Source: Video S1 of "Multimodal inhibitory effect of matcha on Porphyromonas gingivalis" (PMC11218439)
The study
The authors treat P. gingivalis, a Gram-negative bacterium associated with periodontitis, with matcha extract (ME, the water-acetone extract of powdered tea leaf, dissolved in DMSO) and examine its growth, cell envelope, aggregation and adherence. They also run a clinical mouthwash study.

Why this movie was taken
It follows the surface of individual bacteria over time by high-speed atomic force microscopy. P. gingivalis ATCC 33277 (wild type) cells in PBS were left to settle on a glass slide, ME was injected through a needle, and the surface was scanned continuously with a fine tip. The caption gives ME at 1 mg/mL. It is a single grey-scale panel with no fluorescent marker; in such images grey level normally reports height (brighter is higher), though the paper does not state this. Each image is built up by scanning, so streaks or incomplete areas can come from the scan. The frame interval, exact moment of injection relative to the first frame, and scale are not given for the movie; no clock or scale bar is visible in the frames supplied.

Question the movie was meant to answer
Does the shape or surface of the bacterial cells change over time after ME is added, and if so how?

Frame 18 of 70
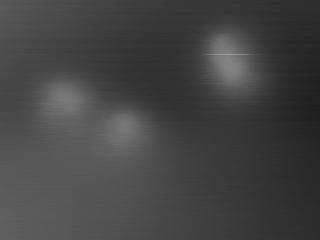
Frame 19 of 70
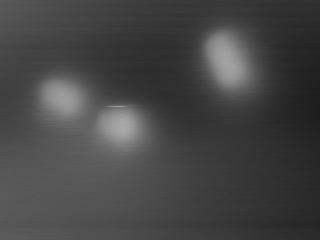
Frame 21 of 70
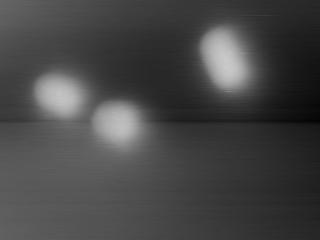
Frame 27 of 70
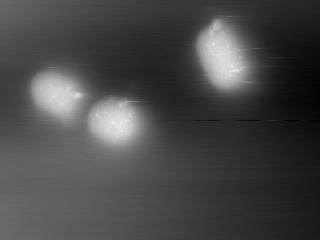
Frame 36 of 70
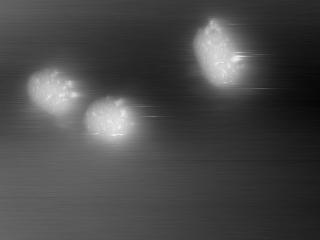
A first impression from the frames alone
Smooth envelopes turn granular almost abruptly, then roughening levels off. Seen: at frame 22 the cells are still smooth. By frame 24 the rod and lower ovoid carry discrete bumps, by about frame 30 bumps cover most of each exposed surface, and the texture lasts to frame 70. Known: catechins bind lipids and proteins and could cause outer-membrane blebs or extract-protein deposits. Inference: the short onset and plateau suggest binding to a limited number of sites, or depletion of extract. A tip change during the disturbed scans at frames 21-22 could reveal some grain, but does not easily explain knobs that appear later, one after another.

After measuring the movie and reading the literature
Matcha extract makes smooth bacteria turn bumpy
After matcha extract is added, all three gum-disease bacteria in one movie change from smooth to bumpy; the roughness builds over about two to four minutes and then levels off, and the paper itself already reports the bumps and their growth.

Before the extract acts, the three Porphyromonas gingivalis cells are smooth domes. Around frames 17-19 the image dims and recovers, which I take to be the injection. From frame 23 small bumps appear, and 3 of 3 cells are bumpy to the end. This is one movie, and the only other one opened does not repeat it, though its dose and zoom make it a poor test.

Fine relief is about 0.6% of cell height to frame 22, 0.9% at frames 24-25, 1.2-1.4% at 30-32 and 1.6-2.5% at 42-47. The start is fairly sharp and close in time on neighbouring cells, but a strict threshold gives frames 23, 29 and 24. The rise then takes roughly 12-25 frames, nominally 2-4 minutes. Relief in raw grey levels off by frame 34 in two cells, nearer the first reader's account; normalised relief does so at 40-45.

Following individual sites corrected my own first reading. Of 20 late bumps, only 2 were occupied at frames 24-25, 13 at 30-32 and 16 at 36-43. The first grain is thus mostly not the lasting pattern; lasting knobs join over about 20 frames.

Could the tip have become sharper? It may contribute: flanks narrow slightly in all three cells, and the glass background also becomes about 40% more textured later. As the whole cause it fits poorly. Knobs keep being added long after the disturbance, and simulated blunting makes cells 27-51% larger in area, so sharpening should have shrunk them, yet their measured area grew. The simulation rests on an assumed height scale. No tip check exists.

The source paper already reports the phenomenon. It describes 20-30 nm particles at 3 minutes growing to about 50 nm at 10, marks them on two of these cells, shows smooth DMSO cells beside them, and calls them membrane blebs. I see no steady growth in median diameter, but my filtering could hide it. The nearest other paper, on curry leaf, reports blebs growing over 28 minutes on this species.

Untested: whether the bumps are blebs, polyphenol deposits or collapsed fimbriae, and whether the plateau reflects limited sites, depletion or simply completion. The paper's stiffer, less permeable envelope and lost fimbriae allow a coating. What remains new is a modest time course for three cells in one field.

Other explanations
1. Sharper tip or changed contact: about 10% as whole cause, about 35% as a contributor. For: follows disturbed scans, all cells together; left-flank widths fall slightly in 3 of 3 cells from frame 22 to 24 (10.9 to 10.8, 14.3 to 13.4, 11.0 to 9.7 px), and the left cell reaches 7.3 px by frame 70; glass texture rises later. Against: no clear step beyond earlier scatter for 2 of 3 cells; knobs added to about frame 43; late pattern absent from early averages (0 of 20 sites). Simulated blunting of late frames with a 50 nm tip (assumed 3 nm per grey level) mostly lowers texture, but raises cell area by 27-51%; so sharpening should shrink cells, whereas measured areas grew from frame 22 to 30 (1610/1766/1942 to 1788/1999/2279 px). The simulation failed to smooth the left cell in one of two frames, and area depends on threshold. Shared bump motifs: 6 comparisons 0.57-0.62, flipped nulls 0.57-0.66; left-to-lower slightly exceeds its own three nulls (0.620 against 0.596), so sharing is not strictly excluded.
2. Display scaling: rejected as cause (absolute texture rises in 3 of 3), but it moves the plateau; height swings about 96-166 grey levels.
3. Removal of fimbriae or soft coat reveals existing relief: about 10%; not separable.
4. DMSO: disfavoured by Fig. 1C stills.
5. Limited sites or extract depletion (first reader): untested. Curve shape cannot decide; exponential and ramp fit comparably.

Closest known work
PMC11218439 (source, opened): same movie, same bumps and their growth; only a quantified time course is missing. Nearest other paper opened: PMC8538566 (curry leaf, same group and method): blebs on P. gingivalis by 7 min with number and size increasing continuously to 28 min; differs in extract and in reporting no plateau. PMC9161081 (fennel, opened): HS-AFM nanostructures, OMVs within 3 min by SEM, then swelling and bursting, not seen here. The propolis paper (source ref. 25) was searched for twice and not found. PMC11612287 (complement on E. coli, AFM) and PMC10048926 (EGCG on Shigella) seen as abstracts only. Left as new: a measured curve and site history for three cells.

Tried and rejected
My earlier reading that bump sites are set within about a minute and then only grow: rejected, since only 2 of 20 late sites were occupied at frames 24-25 and 8 of 20 at 28-29, although simple bump counts level early and then rise only modestly. Same-frame onset in all cells: not met by the strict test (23, 29, 24). First raw peak counts fell, not rose: they counted noise, so early-median-subtracted counts were used. Unshifted late-texture correlation was unreliable for the ovoids because of tracking drift, so shifts were allowed. Vertical FWHM after the narrow filter is fixed near 20 nm and says nothing about growth. 'Glass gains nothing': rejected, background texture rises about 40%. Swelling was not interpreted, as height is uncalibrated.

